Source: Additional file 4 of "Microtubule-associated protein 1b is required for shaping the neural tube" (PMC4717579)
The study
The authors examine the role of microtubules, and of a microtubule-associated protein, in neural convergence in zebrafish embryos. This is the stage when cells of the neural plate move towards the dorsal midline as the neural tube is shaped. They use microtubule drugs, gene knockdown and live imaging.

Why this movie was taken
It is the drug-treated partner of a control movie (Additional file 3). A wild-type (AB) embryo treated with nocodazole, which destabilises microtubules, is filmed by confocal microscopy. Scattered cells express membrane-targeted GFP (mGFP, shown in grey), which outlines the cell surface; unlabelled cells are not seen. Single panel, dorsal view, anterior towards the top, high magnification. The midline is not marked. The caption says filming begins at about the 2–3 somite stage (the main text says neural plate, tailbud to 1 somite) at 1 min intervals; the methods say 30 s to 1 min. The printed clock runs from 0 to 2880 sec. The drug dose, when it was added relative to the first frame, and the scale are not given for this movie.

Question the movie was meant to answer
What do the shape, membrane protrusions and movement of neural cells look like over time in the presence of nocodazole?

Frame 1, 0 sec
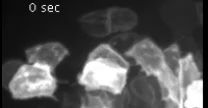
The zebrafish neural plate narrows by convergence: its cells travel toward the dorsal midline while staying attached to their neighbours. In other work, these cells tug on each other through N-cadherin contacts and extend actin-rich protrusions biased toward the midline (PMC12509490). Microtubules probably help by stabilising an elongated shape, directing membrane traffic and maintaining polarity. Nocodazole binds tubulin and prevents polymerisation, so this movie tests which of those behaviours survive without a normal microtubule network. Actin is not targeted directly, so cells could still ruffle or contract.

At the start, the cells on the left and in the centre are broad and polygonal, while those toward the right are narrower and one is drawn out obliquely. Their surfaces are not inert: several have pointed corners or a serrated edge, and the left-hand bright cell bears short, thin processes. Bright spots inside some cells are probably mGFP on internal membranes such as endosomes or Golgi. Two faint anterior cells share a straight boundary and may be sisters, or simply labelled neighbours; the dark gaps hold unlabelled cells, not empty space.

The left-hand bright cell is about 1.3 times longer than wide, whereas a spindle-shaped cell in the untreated partner movie starts near 3.5. That fits poor elongation under the drug, but these are single cells. Neither exposure time nor the midline is known, so protrusion direction cannot yet be judged.

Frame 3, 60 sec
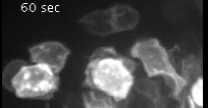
The neural cells keep remodelling their surfaces under nocodazole, but show no clear directed advance over this minute. The left-hand bright cell stays compact while the slender process on its right side disappears from view and its margin is redrawn. The obliquely elongated cell blunts its pointed anterior corner into a rounded lobe, yet keeps a narrow tail beside a concave edge. Such quick changes are compatible with actin-driven protrusion and cortical contraction, which do not need an intact microtubule network.

The central bright cell appears rounder by 60 sec, ringed by dimmer membrane that could be its own thin skirt or an overlapping neighbour. This cannot safely be called rounding up for mitosis: mostly after 30 sec, neighbours on the right fade and the boundary between the anterior pair blurs, so the optical plane probably shifted through the tissue. That pair stays joined, and the small displacements give no evidence of convergence yet.

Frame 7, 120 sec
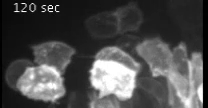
The neural cells still make fine protrusions under nocodazole, but these do not yet pull any cell along. A short stub on the left side of the dim central cell at 60 sec becomes, by 90 sec, a hair-thin thread that crosses most of the dark, unlabelled gap toward a corner of the dimmer left-hand cell, and it persists at 120 sec. It is probably an actin-based filopodium of the dim central cell, or a retraction fibre; part of its apparent growth may be the thread coming into focus. The left-hand bright cell trades its squared posterior edge for a rounded margin with tiny spikes, while the anterior pair stays attached as its pointed end blunts. Both fit cortical remodelling without lasting elongation.

The central bright cell is angular and notched again by 90–120 sec, which argues against mitotic rounding; the dim membrane now looks like a separate overlapping neighbour. Slender cells sharpen at the right, suggesting another focal shift, and they show that not every cell here is compact. Several cells shift rightward together, more like tissue drift than demonstrable convergence.

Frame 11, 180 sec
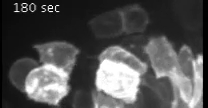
The neural cells go on reshaping their surfaces, and the thin thread behaves like a process of the dim central cell. At 120 sec it spans most of the gap toward the left-hand cell; by 150 sec its far end has clearly pulled back, and at 180 sec about half to two-thirds of its length still projects from the central cell with no sign of further shortening. Partial withdrawal of a filopodium or retraction fibre would explain this, though part may have left focus. No cell body follows it.

The left-hand bright cell loses its tapered left end, mostly by 150 sec, and becomes narrower and rounder, while the central bright cell's posterior notch closes into a blocky outline. Cortical actomyosin probably drives such rounding; without microtubule support, a cell may resist it less well, but that needs the control. The leftmost cell of the anterior pair regains its point, so its earlier blunting was transient.

Nearly all labelled cells shift rightward together, which could be tissue movement, embryo drift or convergence toward an unseen midline.

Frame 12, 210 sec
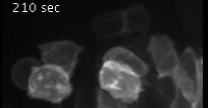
The neural cells keep their compact bodies and contacts, and the most informative change is that their interiors can now be read. Every labelled cell dims together within 30 sec, which points to a lower imaging gain or laser power, not to loss of mGFP from membranes. The central bright cell, saturated before, now shows a membrane rim and a bright internal cluster beside a darker rounded area, possibly its nucleus. The left-hand bright cell holds several separate spots. These are probably endosomes or Golgi; in other cells nocodazole scatters the Golgi, but scattering cannot be shown here without the control.

Protrusive activity continues on a small scale: short spikes stand out on the central bright cell's right margin, and the left-hand cell has a sharper corner at its anterior left. That corner weakens my earlier suggestion of progressive rounding, and saturation may have exaggerated the central cell's blocky outline. Most cells again shift rightward together, so independent migration is still not evident.

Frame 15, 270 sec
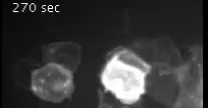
The dim central cell puts out a new process, so neural cells can still start protrusions in nocodazole. Its rounded right end sharpens by 240 sec and sends a short, thin strand toward the obliquely elongated cell. At 270 sec the strand is no longer visible, but the end stays pointed. Local actin assembly probably drives this. The cell's earlier thread was on its opposite side, which would fit weakly fixed protrusive polarity, although two events without the control cannot show that.

The left-hand bright cell loses its anterior-left corner by 240 sec, so that corner was transient, and it stays compact.

The final 30 sec cannot be read as a general shape change. The central bright cell saturates while the left-hand cells and anterior pair dim and the right-hand cells blur, pointing to a focal shift plus altered gain rather than new mGFP. The pair's shared boundary remains visible as its outer edges vanish, suggesting that this contact extends deeper. No cell body clearly advances.

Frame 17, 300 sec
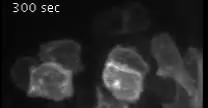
The neural cells keep their bodies and contacts through the apparent disruption at 270 sec, which supports a focal and gain change rather than collapse. By 300 sec the anterior pair is faintly outlined again on both sides of its shared boundary, and the obliquely elongated cell regains its concave edge and narrow tail. That cell's shape has therefore lasted several minutes in nocodazole, so some elongation persists under these conditions.

The left-hand bright cell changes from a rounded posterior margin to a flatter edge with sharp corners. Cortical tension and pulling at neighbour contacts could produce this, although a different optical level may contribute. The dim central cell's pointed right end is now blunt, consistent with a short-lived protrusion, and it caps the bright cell along a straight, bright interface where two labelled membranes probably add together.

The bright cell's compact internal cluster is visible again, as at 210 sec; its identity remains uncertain. No cell body clearly advances.

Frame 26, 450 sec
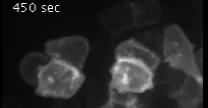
The contact between the two central cells changes from straight to curved, showing that junctions remain mechanically active in nocodazole. It stays straight until 390 sec, then by 420–450 sec bows into the dim cell, which becomes a thinner, angular cap. Higher cortical tension or pressure in the bright cell could push the contact outward, as could the dim cell wrapping around it; a tilted contact seen at a new depth is also possible.

The bright cell's internal cluster stretches from a compact spot into a short bar by 390 sec and stays so, probably as membrane compartments rearrange or rotate. By 450 sec its posterior right margin is spiky. The left-hand bright cell loses its square corners, extends a small right-hand lobe at 360 sec, withdraws it by 420 sec, then becomes angular again, so its protrusions remain short-lived.

The obliquely elongated cell persists. The labelled cells pause at first, then from 330 sec drift rightward together in small, even steps, about a quarter of a cell diameter by 450 sec. Such shared displacement could be tissue movement or embryo drift, so it is not by itself evidence of convergence.

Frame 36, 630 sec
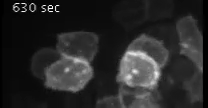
The central bright cell's internal membrane compartment rearranges while its cortex stays active. Its bright bar first compacts, then resolves by 540 sec into two bodies that are farther apart and obliquely arranged by 630 sec, beside and partly over the presumed nucleus. A Golgi or pericentrosomal endosome cluster losing its microtubule tether could split this way. Two parts rotating into view, or compartments separating before mitosis, would look similar, and no division follows here.

This cell also rounds out a bulge on its left flank at 510 sec, which is pointed at 540 sec and gone by 570 sec; smaller bumps are back on the same flank at 600 and 630 sec. So protrusions form repeatedly but do not last, and the rounded one may be an early bleb. The cell's curved contact with the dim cell persists, making a momentary focal effect less likely; the dim cell rounds from an angular cap into a dome.

The dim left-hand cell sharpens its anterior-left corner at 510 sec and becomes squarer, while its bright neighbour becomes a smoother oval. The labelled cells shift rightward together, so individual migration remains undemonstrated.

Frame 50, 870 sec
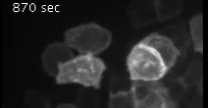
The left-hand bright cell lengthens as its contact shrinks, so neural cells in nocodazole can still elongate and remodel adhesions. From nearly as wide as long at 600 sec, it is about one and a half times longer than wide by 720 sec, with its long axis mostly across the head-to-tail axis, and it stays so. Its broad edge with the dim cell becomes a narrow bridge by 840–870 sec, with a dark gap on its left side. Meanwhile the dim cell rounds into a lens, and its bright partner becomes concave-edged and sharp-cornered. Cortical tension could shrink the junction or pull on its remaining anchors, although tilted membranes viewed at another depth could look similar.

The central pair stays broadly joined. Its curved contact straightens obliquely by 720–750 sec as the bright cell forms a right-hand point, then bows again by 870 sec. The bright cell also pushes a small knob from its posterior left corner at 810 sec, gone 30 sec later.

In both bright cells, compact internal spots become irregular streaks or patches, mostly after 780 sec. Endosome or Golgi dispersal without microtubules would fit, but so would a focal change. Neither cell divides, and the shared rightward shift still shows no independent migration.

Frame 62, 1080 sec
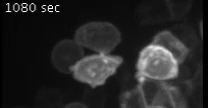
The central bright cell forms larger, rounder bulges than before, and they are short-lived. A small one lies on its posterior edge at 900 sec and is gone by 930 sec; a larger, smooth one stands at the posterior right at 960 and 990 sec and is largely gone by 1020 sec. Their shape and speed suggest blebs, where pressure pushes membrane off the cortex before actomyosin retracts it, although a neighbour's lobe could look similar. In T cells, nocodazole activates RhoA and causes ROCK-dependent blebbing (PMC2808253), and in endothelial cells blebbing after microtubule loss needs the Rho activator GEF-H1 (PMC7339229); that may apply here.

This cell also becomes dome-shaped, and its contact with the dim cell broadens into a bright crescent, probably a tilted or overlapping interface. The dim cell narrows from a dome to an oblong, so tension at their boundary probably keeps shifting.

The left-hand bright cell remains elongated across the head-to-tail axis. It pushes out an anterior-right point by 1020 sec, which blunts, then sharpens by 1080 sec. Its narrow bridge to its dim partner persists, weakening the idea of full detachment. Both groups still shift rightward together.

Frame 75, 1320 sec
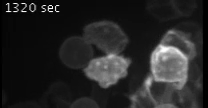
The central bright cell blebs repeatedly at one site, which strengthens the idea that its cortex is under high contractile pressure in nocodazole. Its anterior left swells at 1170 sec, is smooth at 1200 sec, and by 1230 sec carries a new rounded bulge with a bright membrane line across the base. This spreads along the flank by 1260 sec and is absorbed by 1290 sec; at 1320 sec a corner stands there. Pressure detaching membrane from the old cortex, then cortex reassembling beneath it, would explain this order. A second lobe, at the posterior right from 1170 sec, instead persists and becomes a hooked tail by 1290 sec, so not every protrusion is a brief bleb.

The left-hand bright cell loses its anterior-right point by 1200 sec and shortens somewhat, then becomes scalloped, with spots scattered through it by 1320 sec. Its dim partner changes from a lens to an angular shape with a concave edge, still joined at the narrow contact. The neighbouring round cell stays smoothly spherical; mitotic arrest is possible, but unlabelled chromosomes leave that open.

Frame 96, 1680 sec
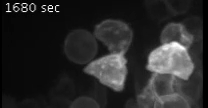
The central bright cell blebs again and again at its anterior left, at intervals of about 60–90 sec, consistent with strong cortical contractility in nocodazole. Its hooked tail withdraws by 1440 sec. A bulge with a bright line across its base stands at the anterior left at 1470 sec and is gone by 1500 sec; others follow at 1560 and 1620 sec, each absorbed within 30 sec, and a posterior-left knob appears at 1650 sec. Meanwhile a new posterior-right point, present from 1500 sec, grows and the cell becomes broader and flatter. Internal membranes come to lie in a band beside a smooth area, probably the nucleus. All cells change appearance together between 1470 and 1500 sec, so a focal step probably exposed part of this arrangement. The band could be mistaken for a new boundary between daughters, but no clear cleavage furrow precedes it.

The left-hand bright cell replaces its scalloped edge with a tapered left end by 1350 sec and keeps it for over five minutes, so some polarised shape can persist even as its overall outline becomes compact. A right-hand bulge at 1590–1620 sec is largely withdrawn by 1650–1680 sec. Its dim partner becomes teardrop-shaped, narrowing toward their surviving contact, probably under tension. The round cell remains spherical and undivided.

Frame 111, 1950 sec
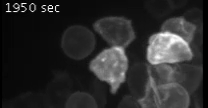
The central bright cell keeps blebbing, now at both ends, so its cortex probably remains under high contractile pressure in nocodazole. An anterior-left lobe at 1710 sec flattens by 1740 sec, when a small posterior-left lobe is present; that is gone by 1770 sec. An anterior-left bleb with a bright line across its base stands out at 1800 sec and is mostly absorbed by 1830 sec. At 1890 sec two bulges coexist, one on the left flank and one at the posterior right. The posterior-right one shrinks by 1950 sec, while the anterior-left corner again has a doubled edge. Blebs at opposite ends look more like scattered cortical failure than one stable leading edge.

The cell's internal band breaks into patches while one smooth, presumed nucleus persists beside it, further evidence against a daughter boundary.

The left-hand bright cell blunts its long-held tapered end and narrows its posterior corner into a tail by 1950 sec, so its polarity is remodelled too. Its dim partner becomes angular, still joined at a narrow contact. The round cell stays undivided. The rightward shift has stopped; instead the whole central bright cell moves anteriorly by more than a quarter of a cell diameter, while the left-hand bright cell and round cell move much less, so movement is no longer uniform.

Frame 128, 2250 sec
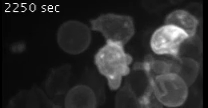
The left-hand bright cell now blebs as its central counterpart has, so probable cortical instability in nocodazole is not confined to one cell. Its left point sharpens at 1980 sec and is gone by 2070 sec, when a finger-like lobe appears beside its posterior tail. That lobe shortens and is withdrawn by 2160 sec; two rounded bulges, absent at 2220 sec, sit on the right flank at 2250 sec. The tail instead persists, thickening into a blunt lobe, and the cell's long axis now lies close to head-to-tail. The dim partner stretches out a left-hand corner while remaining attached at the narrow neck.

The central bright cell pushes out a knob at its posterior right at 1980 sec, then loses that whole side, becoming deeply concave by 2190 sec. The smooth area I called its nucleus darkens from about 1980 sec and drops out of the outline, so it was more likely a thin flap over an unlabelled neighbour. Flap retraction, the neighbour pushing in or a focal change could explain this. Its dim partner rounds up, still in contact. The spherical cell remains undivided, and a small round labelled body, perhaps a fragment of a dying cell, comes into view away from the group by 2190 sec.

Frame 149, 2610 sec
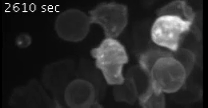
The left-hand bright cell keeps shifting where it protrudes but becomes a longer, angular body, about one and a half times longer than wide along the head-to-tail axis. Neural cells in nocodazole can therefore still elongate. Its right-flank bulges are gone by 2310 sec, when two appear on the opposite flank; the right flank has a corner again at 2340–2370 sec, and the left bulges again at 2400 sec. The right corner then grows into a point that is longest at 2520 sec and shrinks to a step by 2580–2610 sec, when a new lobe appears on the left. The posterior tail meanwhile widens into a broad block.

This cell lags as its spherical neighbour moves anteriorly by about a third of a cell diameter. The dim partner, reaching the spherical cell on its left, moves forward too and tapers toward the narrowing neck, consistent with tension between anchored contacts.

The central bright cell keeps its concave side, favouring a neighbour pressing in over a passing focal change. Its left flank pushes out at 2310 and 2400 sec, its anterior-right point broadens at 2370 and 2520 sec, and a posterior knob appears at 2580 sec.

The posterior-right round cell loses most of its bent internal membrane lines, perhaps folds smoothing out or leaving focus. No round cell divides.

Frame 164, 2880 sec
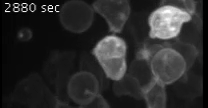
The central bright cell keeps blebbing at scattered sites to the end, consistent with a cortex under high contractile pressure without a stable front in nocodazole. A large left-flank bleb at 2640 sec is absorbed by 2700 sec. A posterior bulge with a bright line across its base appears at 2760 sec and is joined by one on the left flank at 2790 sec; the left one flattens within 30 sec, and a posterior-left knob follows at 2850 sec. Only the anterior-right lobe lasts longer.

The left-hand bright cell loses its steps and becomes a tapered oval, though brief left-flank bulges still appear at 2730 and 2790 sec. The line between its textured anterior half and smooth posterior half persists to 2880 sec. Without a furrow it is more likely residual cortex, a fold or the edge of the nucleus than cytokinesis. Its neck to the dim partner thins, a dark slit opens from one side by 2790 sec, and only a slender bridge seems to remain at 2880 sec, so this strained contact is close to breaking, unless it is leaving focus.

A thin membrane streak enters the posterior-left round cell's outline, either an infolding or a neighbour's process. No round cell divides. The two larger round cells move anteriorly by about a quarter of a cell diameter and the left-hand bright cell by far less, but convergence remains undemonstrated.

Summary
Neural plate cells converge by moving toward the midline and extending protrusions biased that way; in other work, actin-rich protrusions point medially (PMC12509490), and microtubules probably support this polarity. In nocodazole, the labelled cells stay mostly compact but active. Early on they make thin, short-lived processes: one thread crosses most of a gap at 90–120 sec, is partly withdrawn by 150–180 sec and is gone at 210 sec. Rounded bulges, probably blebs, appear on the central bright cell occasionally from 510 sec and often from about 960 sec; at its anterior left they recur every 60–90 sec between 1470 and 1890 sec, each usually absorbed within a minute. The left-hand bright cell bulges similarly from about 2070 sec. It elongates across the head-to-tail axis (about 1.5 times longer than wide at 720–1140 sec), becomes compact, then elongates head to tail from about 2160 sec. Its contact with its dim partner narrows from 840 sec and is almost gone at the end. Cells drift rightward together by about two cell diameters until about 1400 sec. Anterior movement then continues unequally: the left-hand bright cell lags behind its neighbours.

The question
The movie answers this largely by description. Shape: most followed cells are compact and change outline within minutes, and the left-hand bright cell's elongation is modest and swings by more than 60 degrees. In the untreated partner movie (Additional file 3), one spindle cell stays 3.3–4.3 times longer than wide and turns by less than 10 degrees over 780 sec, so poor and unstable elongation fits the drug, although these are single cells. Protrusions: cells still make them, first thin processes and spikes (90–210 sec), later mostly rounded, bleb-like bulges on several sides (990, 1230, 1890, 2250 and 2790 sec); that control spindle reshapes mainly at its tapered end. Movement: cells first shift as a group, then move anteriorly by different amounts, and no cell body clearly follows its protrusion. Drift, an unmarked midline and focal changes (notably at 240–300 and 1470–1500 sec) prevent any measure of convergence. Bleaching, phototoxicity or general ill health could contribute to blebbing.

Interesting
First, bulges at 1230, 1470, 1800 and 2790 sec keep a bright line at their base, as if membrane has lifted off the old cortex. This could reflect excess RhoA contractility: nocodazole activates RhoA and ROCK-dependent blebbing in T cells (PMC2808253), and GEF-H1 is needed for blebbing after microtubule loss in endothelial cells (PMC7339229). I am fairly confident of blebbing, but not of its cause. Imaging actin and myosin, then inhibiting ROCK or depleting GEF-H1, would test it.

Second, one neighbouring cell, in view from the start, stays spherical and undivided to 2880 sec, and other round cells are visible later. Mitotic arrest is plausible, but confidence is low to moderate: round outlines also occur in an untreated movie (Additional file 8), and dying or detached cells could look similar. Labelled histone, phospho-histone H3 and a death marker would distinguish these.

Third, the left-hand pair's broad contact shrinks to a neck and then to a slender bridge while the bright cell lags behind its anteriorly moving neighbours, suggesting that adhesion yields as the cells are pulled apart or is poorly maintained without microtubules. Confidence is low to moderate, because the contact may leave focus. Z-stacks with labelled N-cadherin, laser ablation and drug washout would test this.

